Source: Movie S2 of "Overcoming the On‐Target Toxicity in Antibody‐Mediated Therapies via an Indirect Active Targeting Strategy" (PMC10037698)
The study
The authors bind CD47 antibody to nanoparticles coated with tumour-cell membrane and examine how antibody and carrier behave with cultured 4T1 mouse breast cancer cells, either with high CD47 or with CD47 lowered by siRNA (called CD47-/- 4T1).

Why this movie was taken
It documents the microscope view of a real-time single cell multi-modal analyzer, which uses an optical micro/nanofibre nanoprobe to guide light to one living cell and record its fluorescence. In the experiment antibody carried PE (red) and carrier coumarin-6 (green), but the frames shown are greyscale transmitted light with no visible fluorescence. Single panel, circular field; the dark tapered object entering from the left is presumably the nanoprobe. Printed: 20X, scale bar 200 µm, date 2022/6/15, clock about 17:10:06 to 17:10:17 (small print). Only about 7 of 500 frames are distinct. Which of the two cell types is filmed, and whether particles had been added, is not stated.

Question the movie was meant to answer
What does the microscope field look like during a single-cell probe measurement, and what, if anything, changes in the probe or the cells?

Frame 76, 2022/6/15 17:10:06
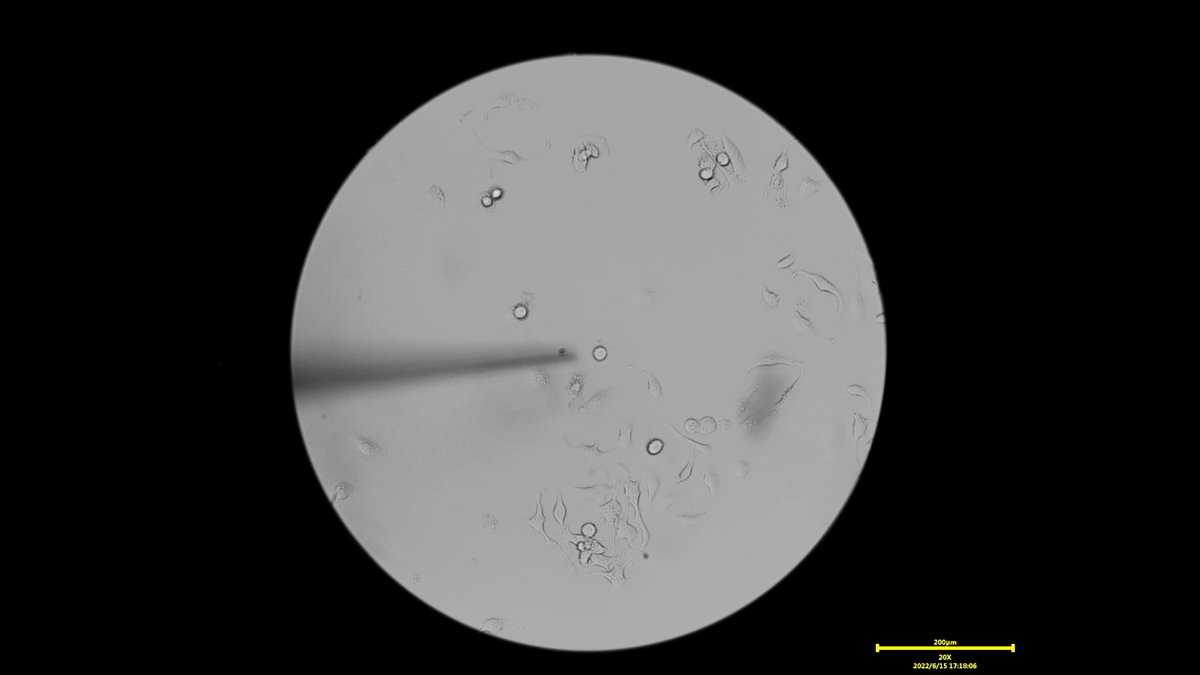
These are 4T1 mouse breast cancer cells, which normally attach to the dish through integrin adhesions and spread by pushing out actin-rich protrusions. Their membrane carries CD47, which in other work binds SIRPα on macrophages and holds back engulfment; an antibody against CD47 can block that signal. Here the antibody rides on nanoparticles coated with tumour-cell membrane, whose adhesion proteins may help them dock onto matching cells. With PE on the antibody and coumarin-6 on the carrier, the nanoprobe can ask, in one living cell, whether the two stay together or part at the surface.

The culture is sparse and at mixed stages of attachment: spindle-shaped and polygonal cells have spread in small groups, while other cells are round and refractile. Those round cells could be in mitosis, loosely attached or dying, and one frame cannot separate these. The tapered, presumed probe ends roughly one cell diameter (about 20 µm) from an isolated round cell, probably the intended target, which has a smooth, unbroken outline. The probe is blurred while that cell is sharp, so much of the shaft lies outside the cell's focal plane, and contact is not evident. Transmitted light shows neither label, so CD47 level, antibody binding and particle uptake cannot be read here.

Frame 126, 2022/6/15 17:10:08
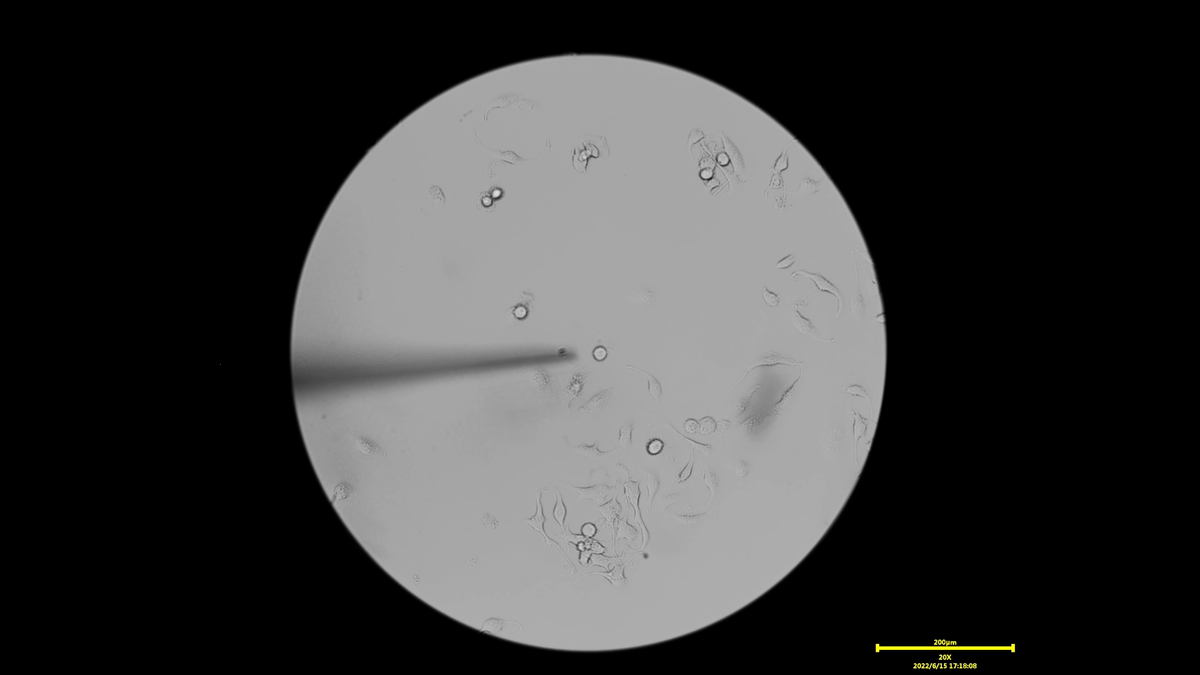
The 4T1 cells did not visibly change over these two seconds. The spread cells keep the same outlines, and the round cells, including the presumed target, stay smooth and in place, with no blebbing, swelling or detachment. The presumed probe is not quite still: its shaft has become slightly darker and narrower while the cells stay in focus, so it is probably being lowered slowly towards their level. Its tip keeps its sideways distance of about one cell diameter, so there is no sign of contact or deformation.

The cells' stillness fits the biology. In other adherent cells, actin-driven edges typically advance from a fraction of a micrometre to a few micrometres per minute, so two seconds of movement would be barely detectable at this scale. Because the round cells do not drift, strong local flow is unlikely and they are probably resting on or weakly held to the dish, though this does not distinguish mitotic from loosely attached or dying cells. Antibody binding or carrier uptake could be continuing without altering cell shape, so a quiet outline says nothing about either.

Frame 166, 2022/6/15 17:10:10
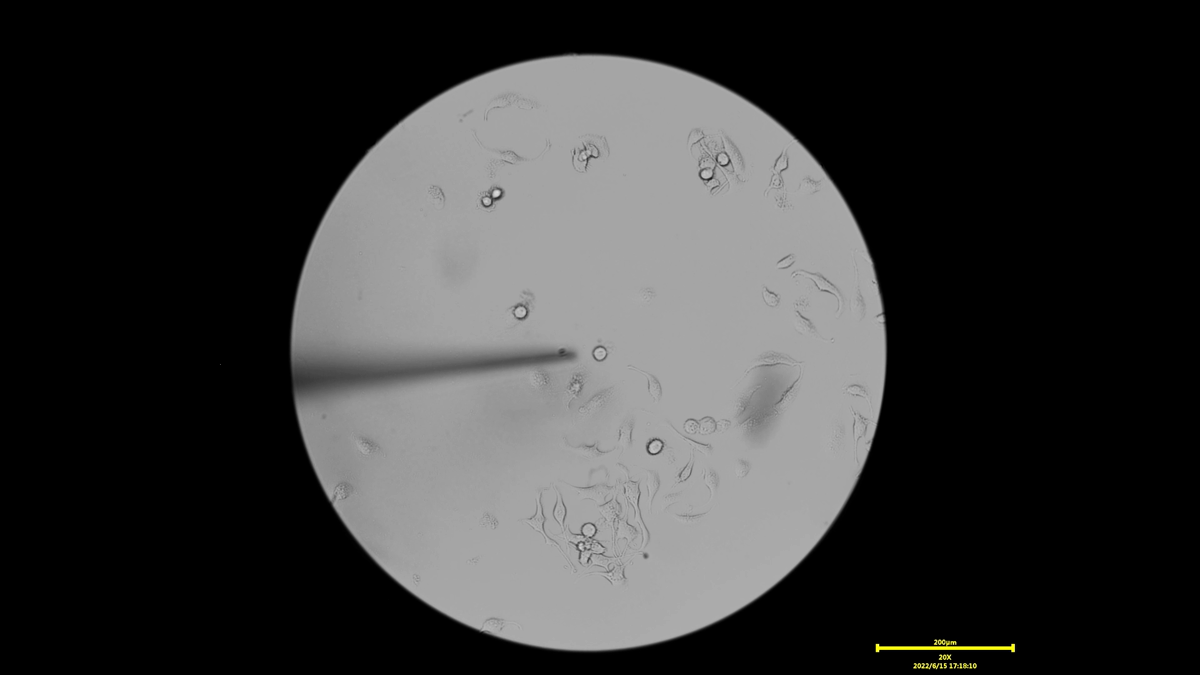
The 4T1 cells remain in the same state of attachment while the presumed probe continues its slow descent. Spread cells hold their protrusions, and the presumed target stays smooth, round and about one cell diameter beyond the tip. The shaft has darkened a little further without moving sideways. There is still no sign of contact, indentation or blebbing, so no mechanical response to the probe can be read.

A neighbouring round cell just above the probe keeps a ragged fringe beside its smooth body. These could be retraction fibres left as adhesions loosened, which in other cells accompany mitotic rounding but also form when interphase cells partly lose adhesion and round up (PMC10165398), so the fringe would not by itself mark a dividing cell. An underlying flattened cell or membrane debris would look similar.

A diffuse shadow farther up and away from the tip looks darker, but it does so in a single video frame together with faint cell edges across the whole field. This is a refresh of the compressed image, not something arriving near the cells or a cell response.

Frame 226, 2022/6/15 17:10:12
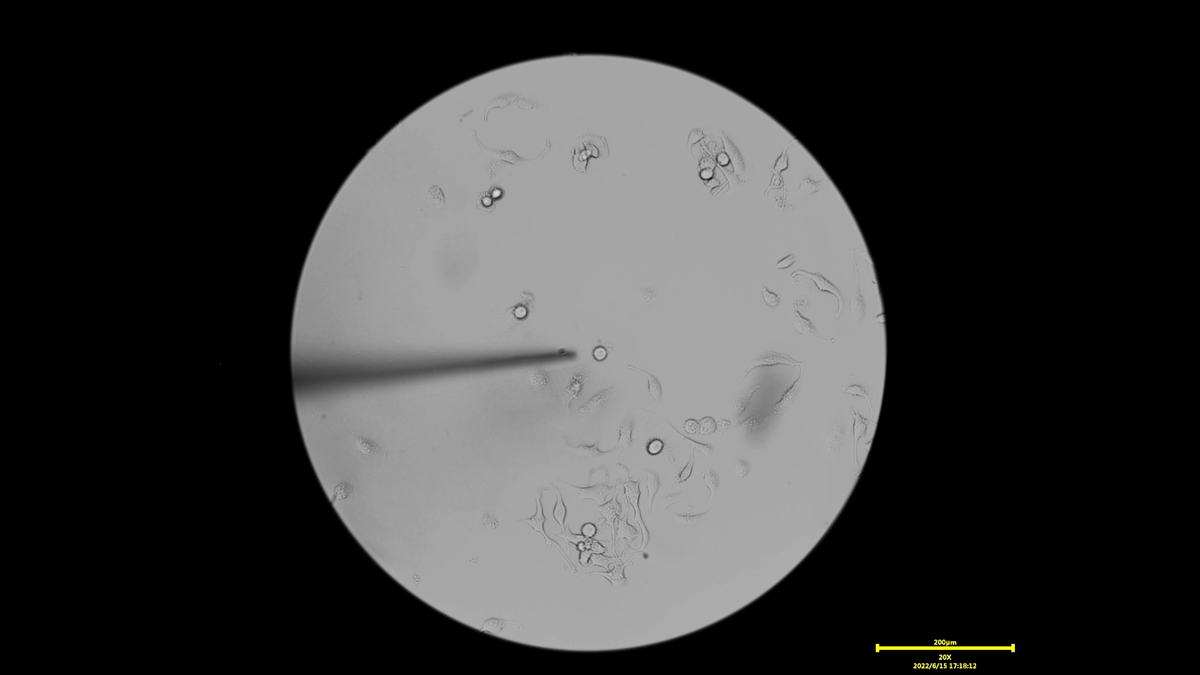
The 4T1 cells show no visible change over these two seconds, although the presumed probe is still being brought down towards them. The shaft near its tip is darker and slightly better defined while cell focus holds, which fits continued lowering. The presumed target stays smooth and round, the sideways gap is still about one cell diameter, and the spread cells keep their outlines, so the cell shows no mechanical response.

Several flattened cells near the tip have a knobbly, granular surface, which could reflect vesicles, blebs or early deterioration. In other cells, blebs expand for roughly 10 to 30 seconds and retract over one to two minutes (PMC4632591), so the unchanged texture argues against vigorous blebbing but cannot exclude slow or frozen blebs. The touching round pair farther from the probe could be recent daughters or simply two loosely attached neighbours, as no division is seen.

The diffuse shadow noted earlier is now slightly fainter and in the same place, as expected of a compression effect rather than something approaching the cells.

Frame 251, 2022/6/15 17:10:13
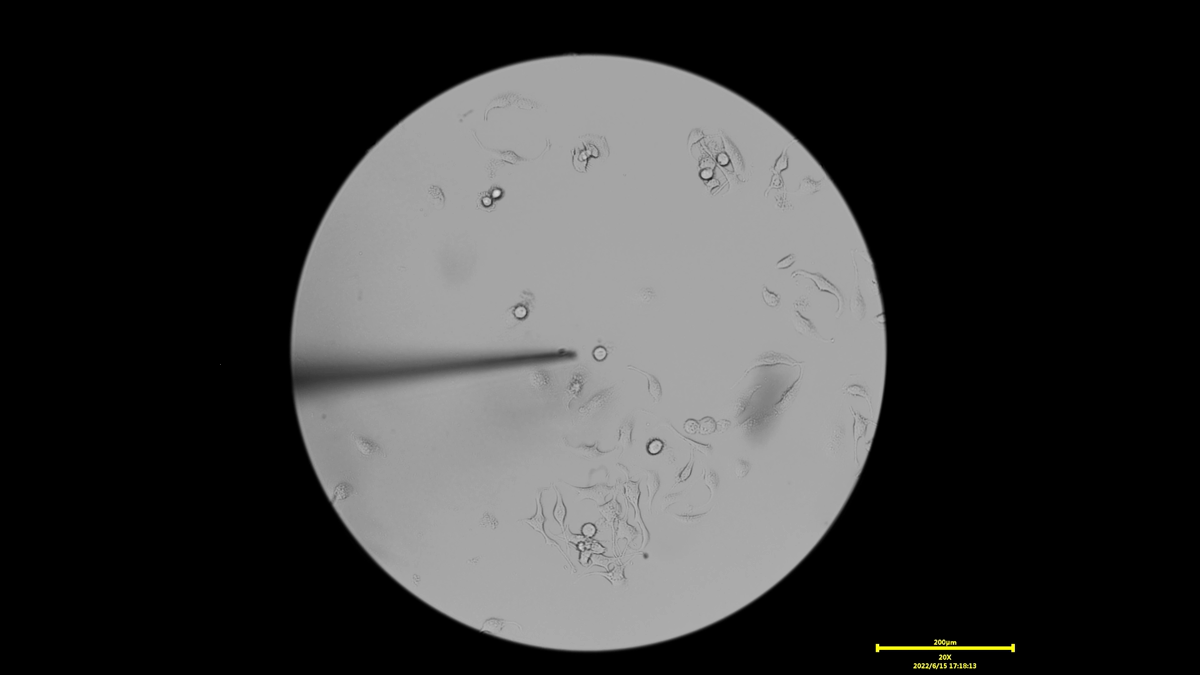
The 4T1 cells did not visibly change in this second, while the presumed probe sharpens a little more as it descends. The presumed target is still smooth and round, the sideways gap to the probe tip has neither closed nor widened, and neighbouring cells keep their spread or granular forms. Seven seconds in, there is still no sign that the probe is pressing on, pulling or displacing the cell.

The target has a faint, irregular fringe on the side away from the probe, also present in the previous frame. It could be thin membrane still holding the rounded cell to the dish, or debris beside it. If it is an attachment, it would help explain why the cell stays put, but without strong flow even a loose cell this large would barely move in seconds.

A small dark body overlaps the probe just behind its tip and is equally still. It has been sharp since the start, when the fibre around it was strongly blurred, so it probably lies at another level, perhaps on the dish near the cells' focal plane, rather than on the fibre. It cannot be taken as a captured cell or particle.

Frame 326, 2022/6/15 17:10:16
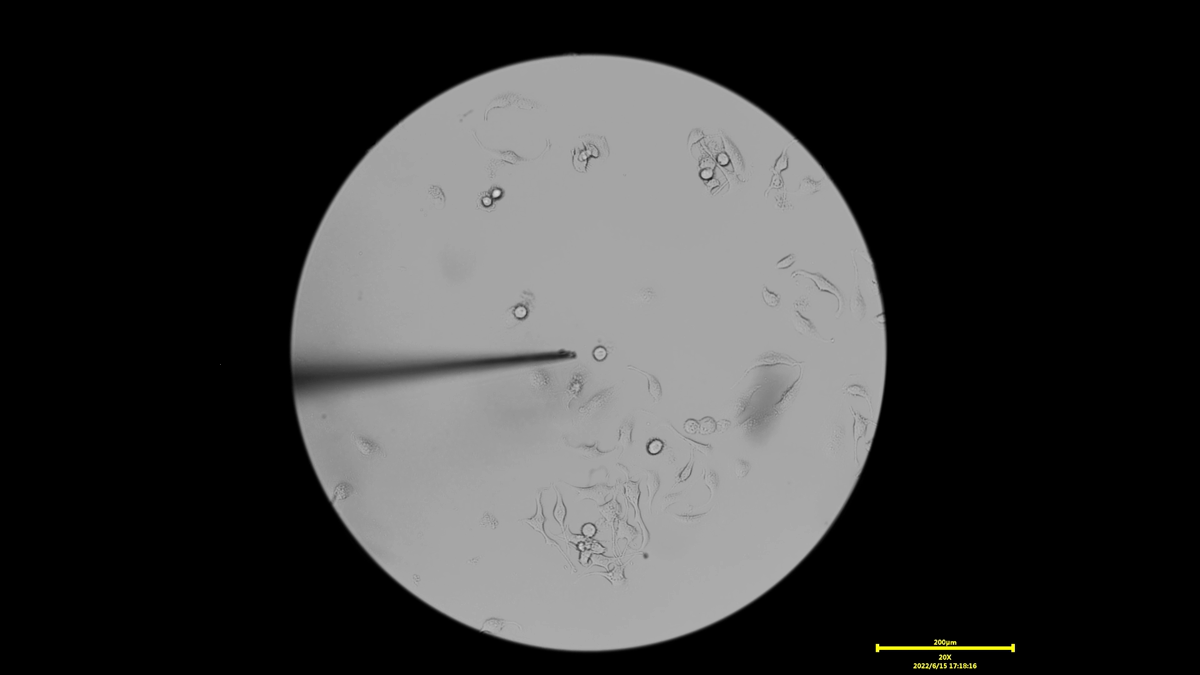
The presumed target cell remains mechanically undisturbed as the probe's descent brings it close to the cell's focal level. The fibre's distal end is now clearly darker, narrower and sharper, while the cells are about as sharp as before, so the probe moved vertically rather than the microscope refocusing. The change is fastest in these three seconds but continues the gradual sharpening of the previous seven. The sideways gap to the cell remains about one cell diameter.

A rounded cell stands taller than its spread neighbours, so a probe level with its body could approach from the side and guide excitation light to a limited region. The target keeps its smooth outline and position, with no dent or bleb to suggest that its membrane or actin cortex is being loaded. The small dark body behind the tip is now partly merged with the darker fibre, but it was already sharp when the fibre was blurred, so its appearance gives no support for attachment to the probe. Antibody binding and uptake remain unreadable here.

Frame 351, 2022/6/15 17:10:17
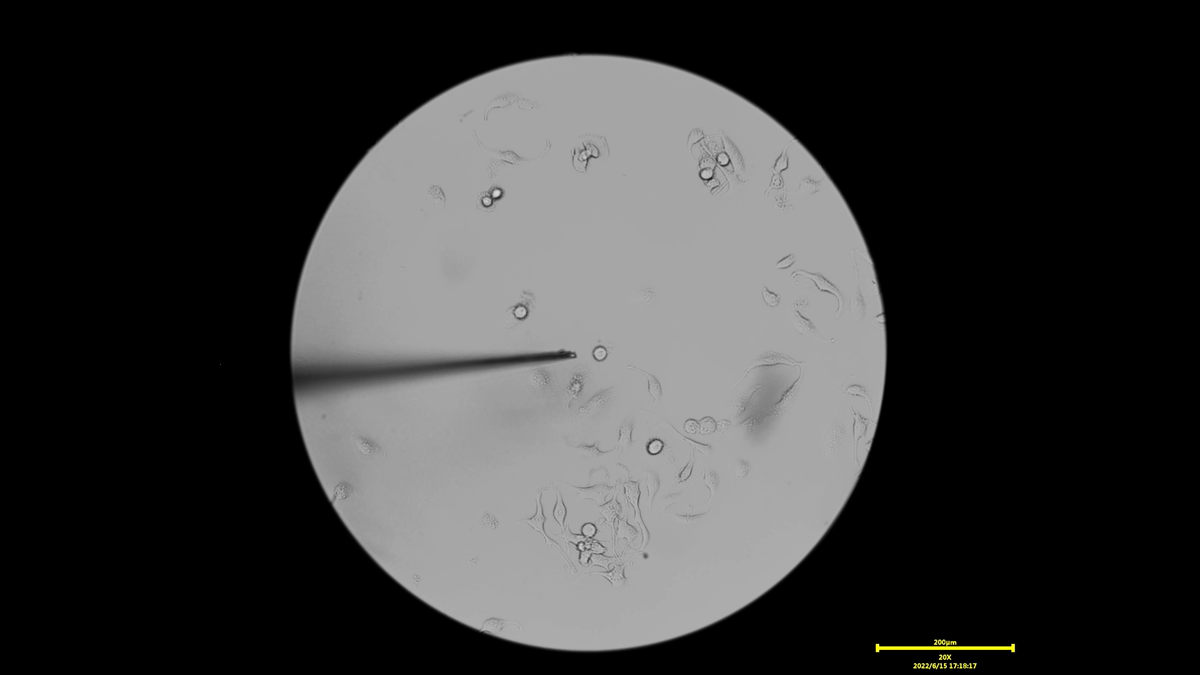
The presumed target cell is still untouched at 17:18:17, as the probe settles at its level. The fibre's distal end is sharper again and shows a small bright point, while the cells' focus is unchanged, and the sideways gap remains about one cell diameter. The point is no brighter than the surrounding field, so it is probably transmitted light passing through the fibre end. It cannot be read as PE or coumarin-6 signal.

Over the remaining six seconds the probe then closes on the cell from the side. From 17:18:18 to 17:18:20 it advances about 22 to 25 µm in small steps, and its tip meets the target's edge in this view, where it stays to the end at 17:18:23. The small dark body stays behind while the fibre slides past it, so it is not attached to the probe. Bringing the tip to the membrane would let the probe excite and collect light from this one cell with little from its neighbours.

The cell is neither displaced nor visibly dented or blebbed in about three seconds beside the tip, and its neighbours are unchanged. This fits gentle contact, with the cell's adhesion and cortical tension absorbing any small force, but a top view cannot prove touch or exclude sub-micrometre indentation. Whether CD47 antibody and carrier stay together or separate needs the fluorescence record.

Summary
4T1 breast cancer cells adhere through integrins and spread by actin-driven protrusion. They round up when adhesions loosen, as in mitosis, poor attachment or death. In the study, membrane-coated nanoparticles carry antibody to CD47, the surface protein that restrains macrophage engulfment. A light-guiding fibre should report from one cell whether antibody and carrier stay together.

The printed clock runs from 17:18:06 to 17:18:23, about 17 seconds. From 17:18:06 to 17:18:17 the spread cells kept their outlines, and the presumed target, an isolated round cell about 21 µm across, stayed smooth and in place about one cell diameter from the probe tip. The distal probe darkened and sharpened gradually throughout, fastest after 17:18:13, while cell focus held, so it was probably being lowered to the cell's level. From 17:18:18 to 17:18:20 it advanced sideways about 22 to 25 µm in small steps until its tip met the cell's edge, and it stayed there to the end. No cell visibly dented, blebbed, detached or divided. The cells tolerated the approach and apparent contact without visible change, but CD47, antibody and carrier remained unseen.

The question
The movie largely answers it for the mechanical steps. The field is a sparse culture of spread and rounded 4T1 cells, with a tapered fibre, presumably the nanoprobe, first ending beside one round cell (17:18:06). The probe is what changes: it descends until 17:18:17, then moves sideways and reaches the target at about 17:18:20, holding for about three seconds. The small bright point at its end is no brighter than the field and travels with the tip, so it is more likely transmitted light than fluorescence. The target did not shift or visibly deform when the tip arrived. The movie thus shows a probe placed against one cell, as a single-cell reading would need, but no confirmed optical measurement. It cannot prove membrane contact in depth, or show antibody release, carrier uptake or CD47 level, and seconds of contact cannot exclude slower responses.

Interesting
First, the presumed target is round while many neighbours are spread. If it is mitotic or dying, its reading may not represent the culture: clathrin-mediated endocytosis is shut down in early mitosis (PMC3924242), and membrane permeability can differ in dying cells. Its shape is clear, its state unknown. A DNA dye, phospho-histone H3 and annexin V/viability staining after probing would distinguish these, and round and spread cells could be probed side by side.

Second, two pairs of round cells touch. They could be recent daughters, which would share out any carrier already internalised and dilute its signal, or chance neighbours. My confidence is low. Time-lapse over hours with a nuclear marker would settle it.

Third, a faint curved outline near the upper edge spans roughly 100 µm. It could be one very flat, perhaps polyploid or senescent, cell, or several thin cell edges. My confidence is low, since its clarity varies with image compression. Membrane and nuclear staining would show how many cells it contains; DNA content and senescence markers could follow.

